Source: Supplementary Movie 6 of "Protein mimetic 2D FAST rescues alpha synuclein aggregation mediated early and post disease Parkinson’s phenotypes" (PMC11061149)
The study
The authors develop synthetic protein mimetics (oligopyridylamides) as candidate modulators of α-synuclein aggregation, and test them in vitro, in HEK cells and in C. elegans models of Parkinson's disease.

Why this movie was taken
It belongs to a set comparing worm movement on day 3 and day 8 in three conditions: wild-type N2, NL5901, and NL5901 given 50 µM of the compound NS163. This one shows NL5901 without compound on day 8. NL5901 expresses human α-synuclein fused to YFP in the body wall muscle. The view has a single panel with several whole worms, dark on a blue background; no fluorescent marker is apparent, so the YFP is not being read out here. In the paper's motility assay, worms are kept at 20 °C in liquid medium with E. coli OP50 as food and FUDR to prevent reproduction; that this clip was filmed in those wells is likely but not stated. There is no printed clock or scale bar, and the frame interval is not given.

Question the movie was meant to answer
How do untreated NL5901 worms move at day 8, for comparison with the other strain, treatment and age?

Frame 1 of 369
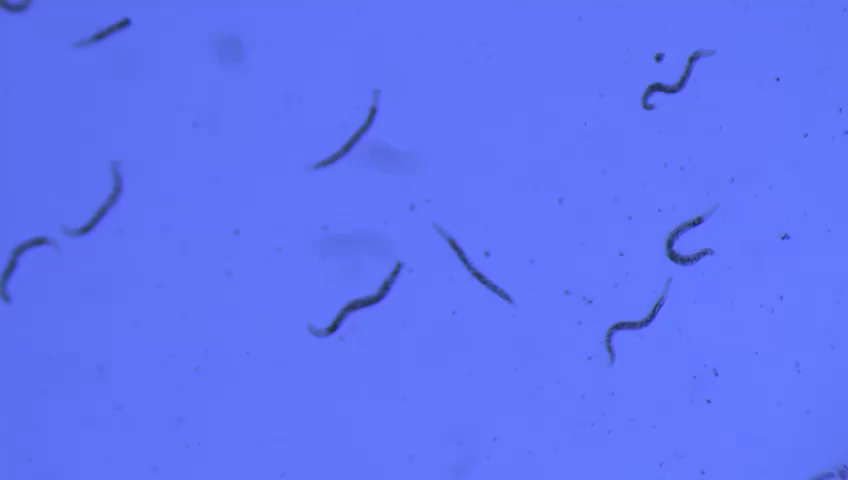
Each worm moves by bending a body lined with 95 muscle cells, arranged in two dorsal and two ventral quadrants along the cuticle. Motor neurons drive this muscle: cholinergic neurons contract one side while GABAergic neurons relax the other, and alternating this along the body produces bends. In liquid, healthy young adults thrash in C-shaped bends at roughly one to two cycles per second. In NL5901 those same muscle cells carry human α-synuclein-YFP, which is known to form inclusions as the worms age. At day 8 this load adds to normal muscle and neuronal ageing, so the movie probes how much bending remains in untreated animals, although it cannot by itself separate the two causes.

The worms hold mixed postures now: in the centre one is nearly straight, one gently arched and one in shallow waves, while toward the other side one is curled into a C and others hold deeper S-bends. Muscle tone therefore clearly differs along at least some bodies, but a still cannot distinguish active bending from a held posture or a pause. The dark mid-body is probably mostly granule-filled intestine, with paler pharynx or tail at the ends. No obvious small larvae appear among the worms, consistent with FUDR.

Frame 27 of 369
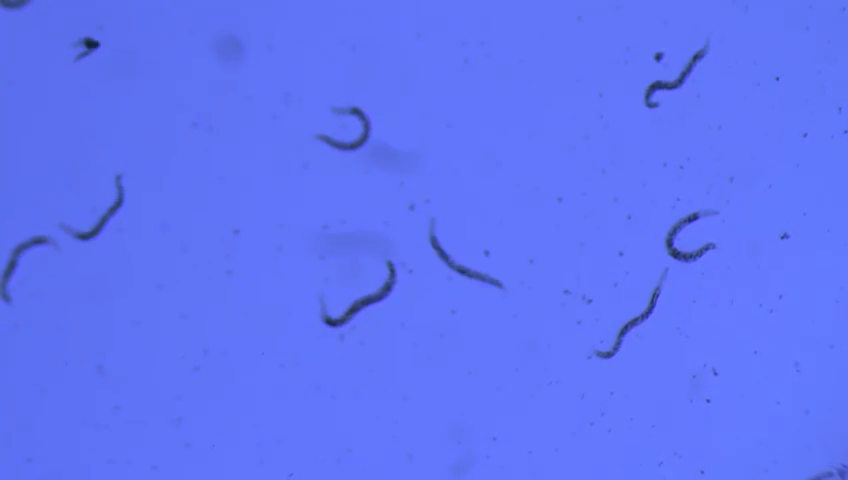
Several of these day-8 worms still drive active bends, so their motor circuits can recruit α-synuclein-loaded muscle, but activity varies greatly between animals. The formerly straight central worm already bends rhythmically: bends start at its paler end and pass backward, repeating about every 15 frames. Its front reverses fully, while its middle bends deeply to one side and only weakly to the other. Its neighbour at left swings one end back and forth repeatedly. Such reversals show that contraction and relaxation still alternate within these bodies.

Other worms move more slowly. The gently arched central worm curls steadily into a deep C, starting near its paler end, which suggests sustained shortening along one side with the opposite muscle relaxed. The worm below it deepens its bends, the lower right one unwinds its S as a new hook starts at its darker end, and the small upper-left one folds sharply. The C-shaped worm at right and the far-left worm barely change, so their postures are held for now.

This spread could reflect uneven muscle or neuronal decline, or simply pauses; without a frame interval, no thrash rate follows.

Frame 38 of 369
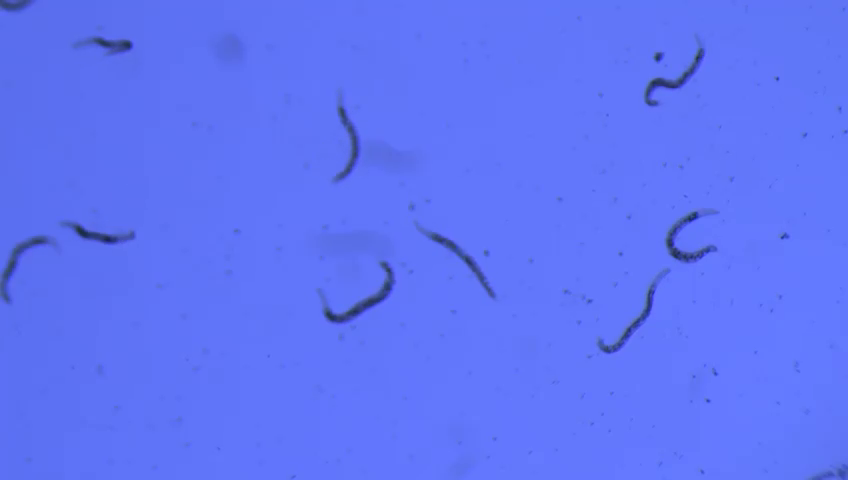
The more active worms now go through the releasing half of their bending cycle, so their α-synuclein-bearing muscle can still relax as well as shorten. The central worm that had curled into a deep C opens to a shallow arch: its upper end swings out first, then the lower limb follows. This argues against a fixed cramp and probably reflects falling cholinergic drive with GABAergic inhibition of the shortened side, helped by cuticle recoil and internal pressure.

Its neighbour deepens its bend, straightens and then arches slightly the other way. The opposing muscle therefore acts in each cycle, although the middle of the body still bends less to that side. The left worm swings its mobile end down until nearly straight, and the small upper-left worm partly unfolds.

The far-left and right-hand C-shaped worms still hold their postures, while the lower central, lower right and upper right worms only adjust slightly. Pausing and impaired muscle or neurons both remain possible.

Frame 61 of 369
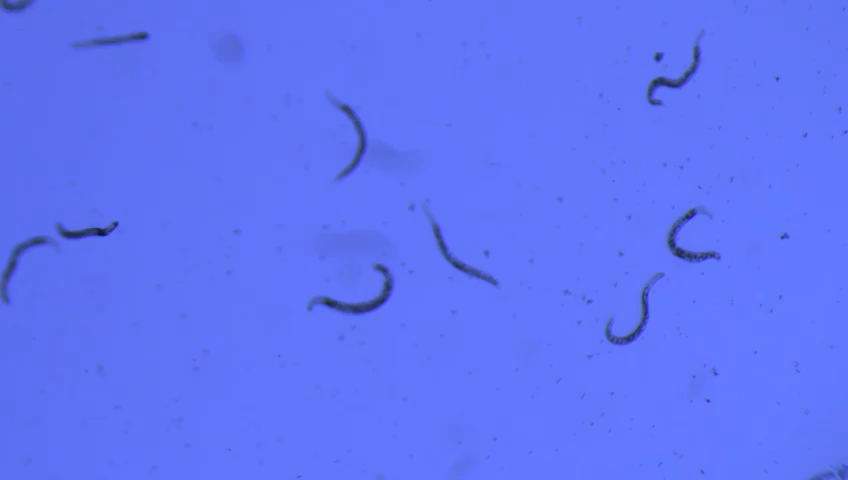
The day-8 bending rhythm persists in some worms, but its speed and extent differ between bodies. The most active central worm bends, straightens and bends again to its earlier favoured side. Its paler upper end changes direction first and the rest follows, briefly forming an S, so the bend travels along the body. This suggests sequential motor-neuron drive, probably with stretch feedback, still coordinates its α-synuclein-bearing muscle. Its upper neighbour relaxes, pauses, then curls again to the same side, without a clear opposite bend.

Below them, one end slowly swings from an upward to a slight downward hook while the other stays curled, showing local muscle reversal. In the lower right worm, the hook at the darker end deepens and spreads toward the middle, so a new bend is replacing the S that unwound. The upper-left worm unfolds and stays nearly straight; the left worm's brief shortening probably reflects out-of-plane bending. The far-left worm stays still, while the right-hand C mainly moves its tips, suggesting its quiet posture is not complete paralysis.

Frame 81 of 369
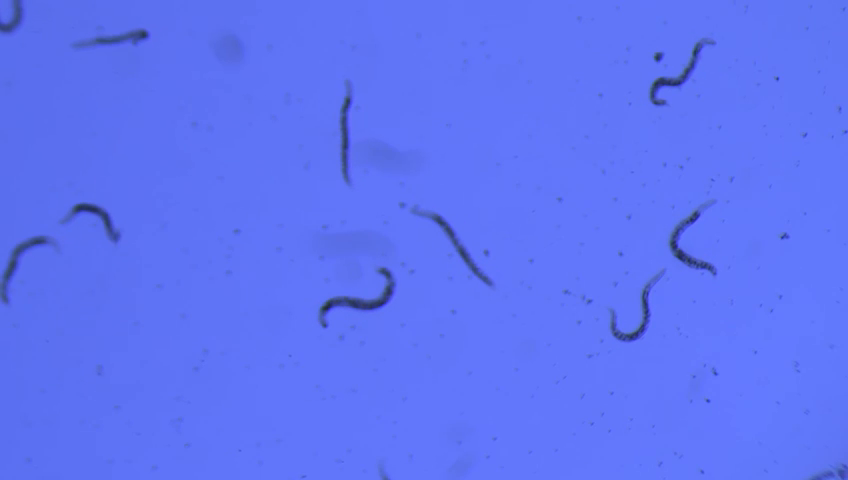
The most active central worm completes more than one full bending cycle, so its motor circuit still alternates both sides of its α-synuclein-bearing muscle. It passes through an S into a deep arch, reverses into a shallower one, then returns to nearly the starting S in about 15 frames. The paler end leads each reversal, consistent with a head-to-tail wave if that end is the head. The opposing muscle repeatedly acts, but the bends remain unequal toward the rear.

Its upper neighbour releases its curl quickly, then lingers almost straight with only a slight opposite flexion, so it is probably slow to start the next contraction rather than slow to relax. The left worm reverses more gradually into an arch. The right-hand C opens as its paler end extends, strengthening the case against paralysis or a fixed cramp. The lower central and upper right worms mainly flex one end, while the far-left worm still holds its posture; local control can therefore outlast vigorous whole-body thrashing.

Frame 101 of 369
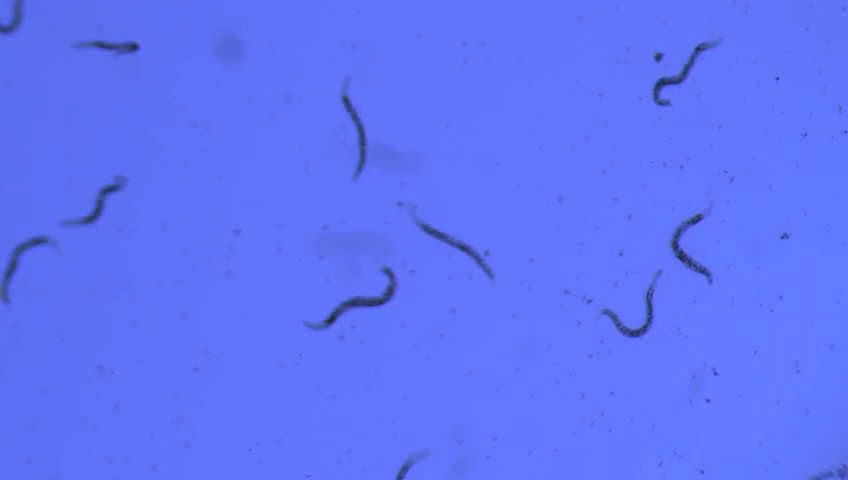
The most active day-8 worms sustain a repeating thrash, so their circuits can still cycle α-synuclein-bearing muscle without a long pause. The central thrasher arches, reverses fully and arches again in about 15 frames, the same as its previous cycle; its opposing mid-body bends are now nearly equal, which weakens the idea of a lasting weakness on one side. A worm partly in view at the lower edge swings its visible end from side to side even faster, about every 9 frames.

The upper neighbour ends its pause, forming a C and then releasing it. Its paler tip leads both phases, again suggesting that drive spreads from one end, probably the head. The lower central worm swings one end back from its downward hook while the other stays curled, so bending here remains slow and local. The left worm turns its arch into an S, and the lower right worm opens its U. The far-left, upper right and right-hand worms mostly hold posture, making the contrast between animals persistent so far.

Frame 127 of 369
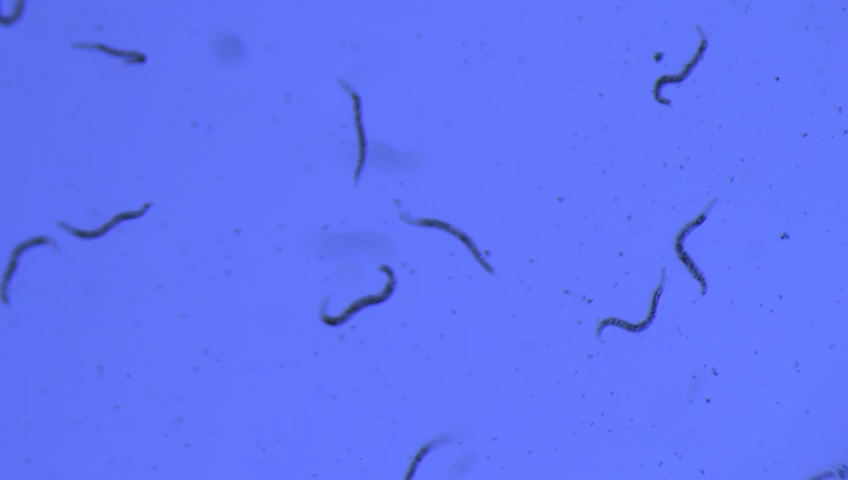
Slow bending now shows up in worms that had seemed nearly still, so these animals are probably driving their muscle at a lower pace rather than having lost it. The right-hand worm opens its C into a shallow S, the lower right worm turns the darker end of its U the other way, and the upper right worm swings its paler end while keeping the opposite hook. The lower central worm steadily curls its paler end upward. These changes take most of the interval, as expected for weak or slowly switching motor drive, though sluggish muscle would look similar.

The central thrasher still reverses fully, completing a cycle in roughly 13 to 17 frames, and the lower-edge worm repeats about every 9, so neither shows clear fatigue. The left worm needs about 26 frames to swing one end down and back. The upper neighbour stays almost straight until its paler tip flexes, perhaps starting another bend. The far-left worm holds its posture.

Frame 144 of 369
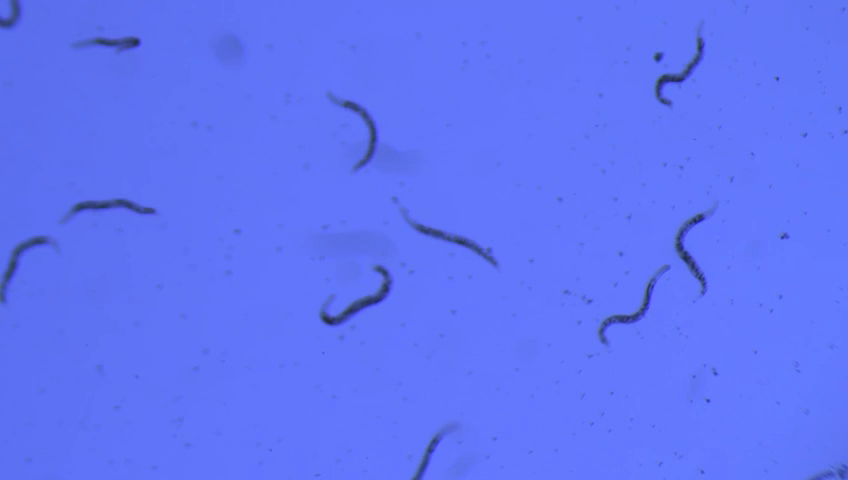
The left worm passes a bend along its body, so its slow motor circuit still sequences α-synuclein-bearing muscle segment by segment. A crest forms near its paler end, briefly sharing the body with a trough and another bend, then broadens toward the other end, turning the S into an arch. Its slow swing therefore looks like a coordinated wave of low amplitude. Those several shallow bends differ from the single long C typical of vigorous swimming, perhaps because weaker drive or sluggish muscle limits each bend.

The upper neighbour did begin a new bend, as suspected: its paler tip flexes first, the C deepens for about ten frames, then that tip starts to release. Curling again to the same side fits a bias or slow switching. The central thrasher still cycles in about 14 frames and the lower-edge worm in about 8, without slowing. The lower right worm reshapes its U into an S. The far-left, right-hand, upper right and lower central worms barely move, so their activity is intermittent or very slow.

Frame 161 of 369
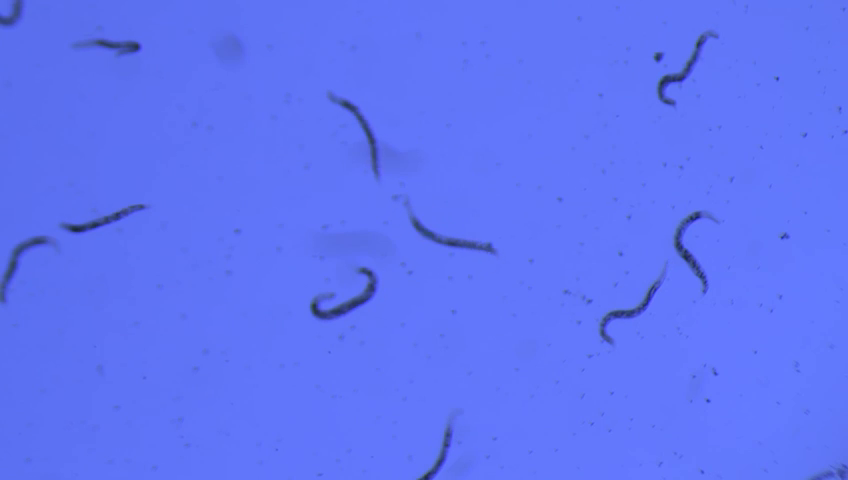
Bending now persists mainly at one end in several slow day-8 worms, so their motor circuits still drive α-synuclein-bearing muscle but recruit little of the body. The upper right and right-hand worms turn their paler tips over while the rest of the body keeps its curve, and the lower central worm slowly curls its paler end inward. If these tips are heads, this fits the separate control of head muscle by nerve-ring motor neurons; drive may then fade along the body, or the body muscle may respond weakly.

The upper neighbour drops its C within about six frames, straightens without a clear opposite bend, then flexes to the same side again, tip first. Its failure therefore lies more in recruiting the opposing side than in relaxing. The left worm flattens its arch and tilts almost straight.

The central thrasher (about 14 frames per cycle, paler end leading) and lower-edge worm (about 9) keep their pace. The far-left worm still holds its posture.

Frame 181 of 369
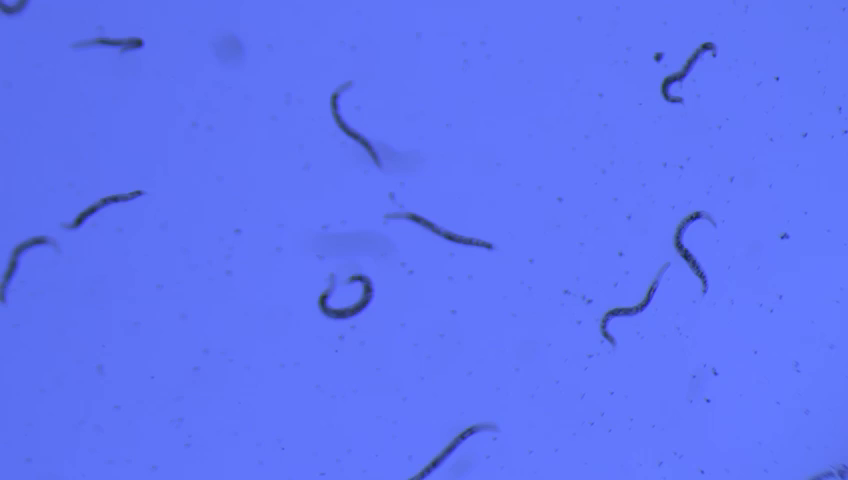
Two slow day-8 worms now recruit more of the body than their end-flexing suggested. The upper neighbour holds its arch for about ten frames, then its paler tip turns over and the upper half curves the opposite way while the lower end keeps a trace of the old bend. The opposing muscle can therefore be driven, so the earlier idea that this worm mainly fails to recruit that side was too strong; a slow or unreliable switch, probably in motor drive, fits better. The lower central worm spreads curvature through its mid-body, changing from a hook into an almost closed ring as its paler tip uncurls, so sluggish muscle there can still shorten together.

The central thrasher (about 14 to 16 frames per cycle) and lower-edge worm (8 to 10) continue without clear fatigue. The left worm tilts slowly, then swings back quickly into an arch. The upper right worm only tightens its tip; the right-hand, lower right and far-left worms hold posture.

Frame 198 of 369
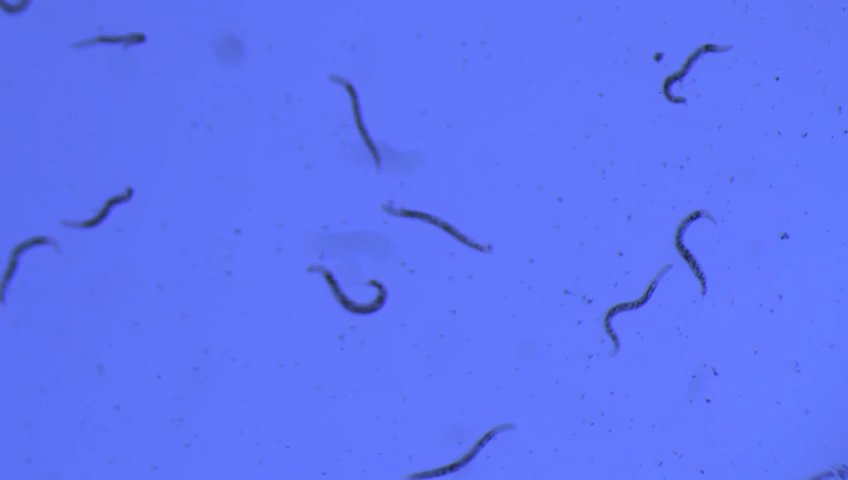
Drive from the paler tip now spreads into the bodies of two slower worms. The upper neighbour swings its paler tip back over across most of the interval, while the old bend below it persists for about ten frames, then flattens into a shallow S. Having reversed once already, it now does so in the other direction, which supports slow but working alternation between the two sides. The lower central worm opens its near-ring by turning its paler tip outward and straightening that half, while the other end stays tightly hooked. Sustained tone there, or a drive that fades along the body, would explain the lag.

The left worm turns its arch into an S within about 8 frames and keeps it, while its darker end makes two small up-and-down strokes about 8 frames apart, faster than the 26-frame swing noted earlier. Slow pacing is therefore not fixed in this animal and probably reflects variable motor drive. The central thrasher (about 14 frames) and the lower-edge worm (about 9) hold their rhythm. The upper right worm unhooks only its paler tip; the lower right worm loosens slightly, while the right-hand and far-left worms hold posture.

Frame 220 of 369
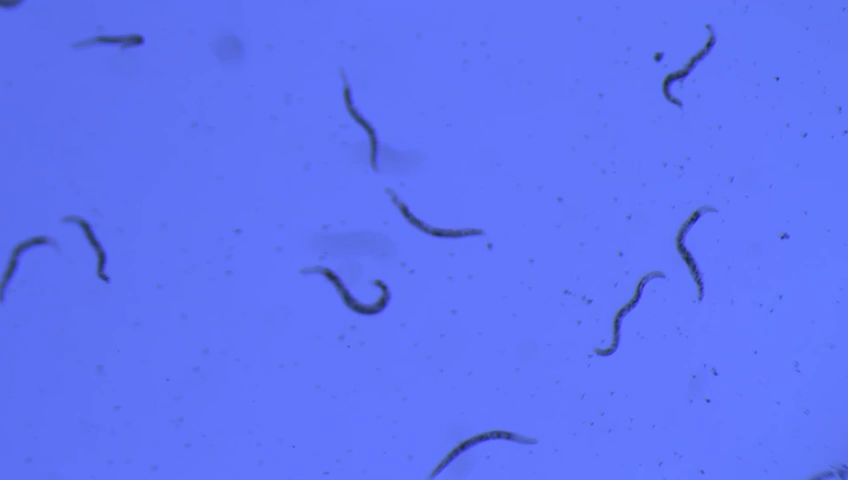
Bends travel slowly along the lower right worm, so its circuit can coordinate much of its α-synuclein-bearing muscle, but they move from the darker end toward the paler one. A new bend forms at the darker end and grows into a hook, while the opposite bend ahead of it shifts toward the middle and flattens. The paler tip hooks over within the same frames, apparently as a separate flexion. If the paler end is the head, this is tail-led sequencing, as in backward movement, where A-type motor neurons act as local oscillators in other work (PMC5780044).

The left worm swings its darker end through roughly a right angle while its paler end stays nearly in place. Because it keeps a shallow S with only its tips changing, this is mostly whole-body turning, perhaps from unequal strokes on its two sides or from fluid or contact at one end.

The upper right worm curls its paler tip over slowly, and the upper neighbour reorients its own late in the interval, with little change further back. The central thrasher (about 15 frames per cycle) and lower-edge worm (about 9) keep their rhythms. The right-hand worm opens slightly; the far-left, upper-left and lower central worms essentially hold posture.

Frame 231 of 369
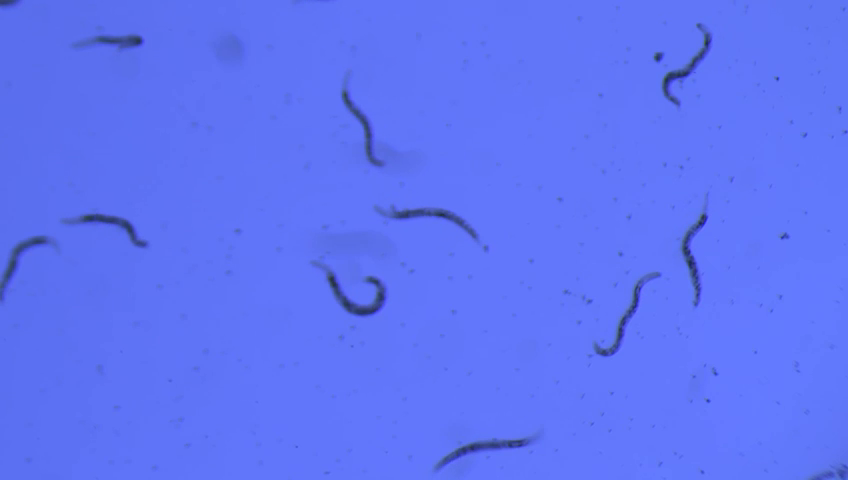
The left worm's motor circuit still produces a brisk stroke. Its arch deepens for about five frames as the darker end curls under, then that end swings out within about two frames and settles into a shallow S. The stroke undoes much of the preceding slow turn, so that turn was probably half of a slow back-and-forth stroke. A slow build-up with a fast release suggests that timing of motor drive, rather than contraction speed alone, limits this worm.

The central thrasher reverses from one full arch to the other, paler end leading, but takes about 11 frames, perhaps slightly slower than before. Its tip is already turning back, so the next bend begins before this one ends. The lower-edge worm keeps its 9-frame cycle.

In the upper neighbour, a small hook forms at the darker end while the older bend beside it moves toward the middle. A new bend is therefore starting at the end opposite to the one that led its earlier bends. The right-hand worm only straightens its paler tip, and the far-left and upper-left worms hold posture.

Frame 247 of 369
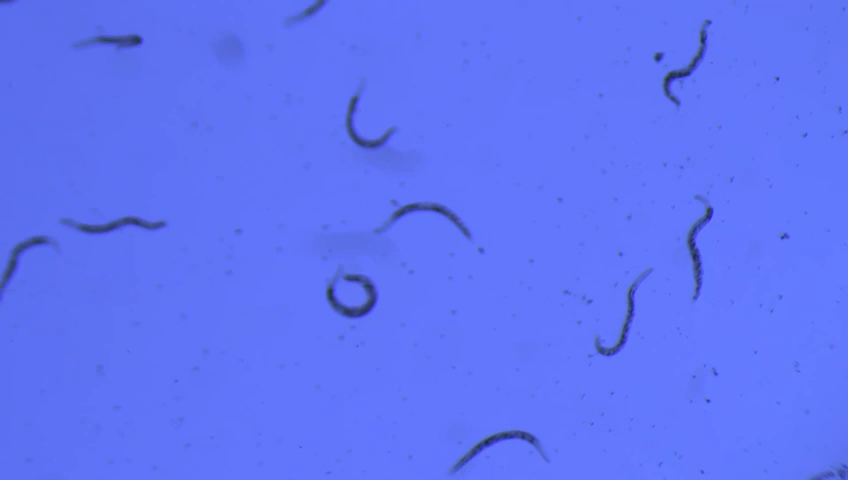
A body-wide bend now builds in the upper neighbour from its darker end: the small hook there enlarges and recruits the middle, turning a shallow S into a C, slowly at first and faster in the last few frames. Earlier bends began at the paler tip, so if that is the head, this may be backward-type drive, which in other work uses A-type motor neurons (PMC5780044).

The lower central worm curls its paler end inward over about ten frames, then holds a nearly closed ring, showing its α-synuclein-bearing muscle can sustain deep shortening. The left worm keeps passing shallow bends toward its darker end.

The central thrasher now takes about 19 frames per cycle, against about 15 before, yet its arch is at least as deep as earlier ones. Slower switching with full contraction fits reduced motor drive better than weak muscle. The lower-edge worm keeps cycling in about 9 frames, and a worm dipping in at the upper edge also repeats about every 9, so the slowing is not shared. The right-hand and lower right worms mainly move their paler tips; the far-left and upper-left hold posture.

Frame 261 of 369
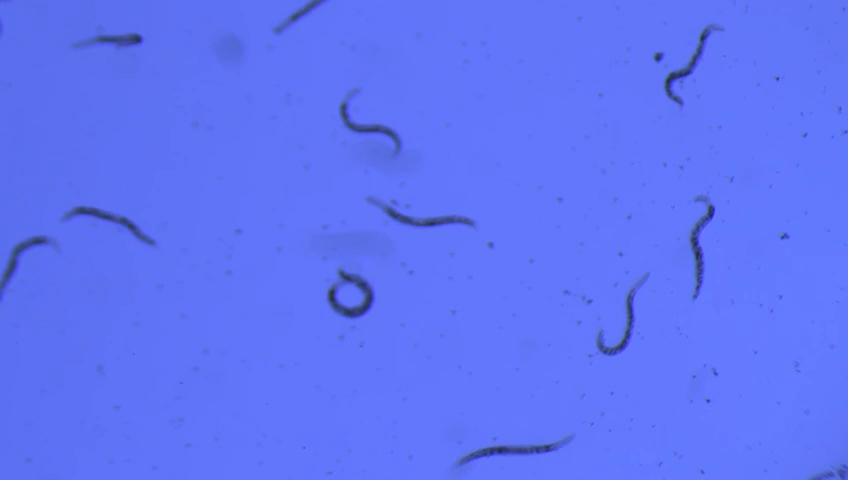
The central thrasher's rhythm slows further. Its paler end leads the reversal as before, lifting out of the deep arch and making an S within about five frames. The new bend then creeps along the body, and after 14 frames, roughly a whole earlier cycle, the worm has only reached a shallow opposite arch with its far end still lagging; a full cycle now takes about 23 frames. Drive still spreads in sequence but more slowly, perhaps from lower motor drive or early muscle fatigue, which this stroke alone cannot separate.

The upper neighbour's darker end again leads: it opens the C, then curls the other way, while the paler end keeps the old bend. This alternation supports backward-type drive, if the paler end is the head.

The two edge worms repeat about every 10 frames, slightly slower than before. The left worm switches quickly into an arch, then stays there. The upper right worm hooks only its paler tip. The lower central worm mostly sustains its ring, but its darker end slides past the paler tip and starts to turn outward; the others hold posture.

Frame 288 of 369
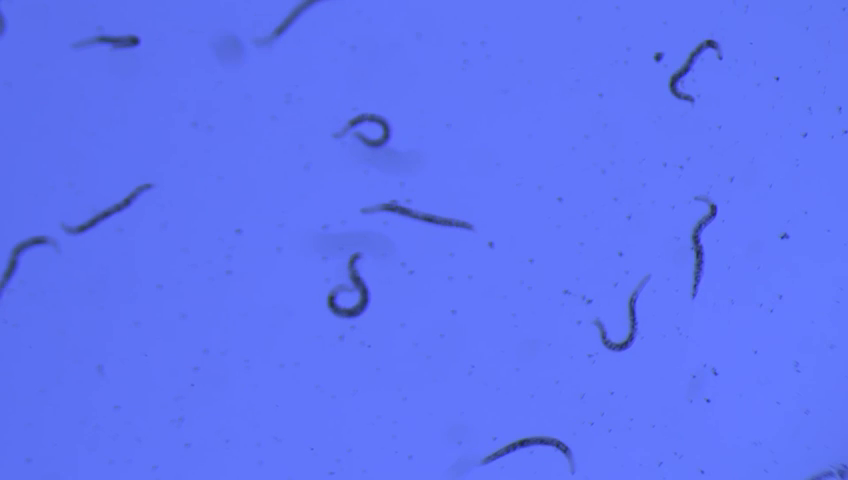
The central thrasher's circuit keeps alternating, but its slowing persists. It moves from trough to arch, back to trough and into another reversal in about 22 frames, against roughly 15 before. The front of the body still bends as deeply as ever, but the bends fade backward, and the rear third keeps a slight curve to one side without reversing. The paler end still leads, so sequencing is intact while drive or muscle output probably declines toward the rear. The lower-edge worm still swings its whole body from arch to trough to arch in 9 to 11 frames, which argues against a change in the medium slowing all the animals.

The upper neighbour curls progressively from its darker end, recruiting the middle until it nearly closes a ring. This slow, one-way spread again fits backward-type drive, if the paler end is the head. The left worm sweeps its darker end over while briefly looking shorter, so part of its stroke is probably out of plane.

The lower central worm unwinds its ring from the darker end, while the paler tip stays curled inside. Its deep contraction can be released, and here too the darker end now leads. The upper right worm hooks its paler tip; the upper-left, far-left and right-hand worms hold posture.

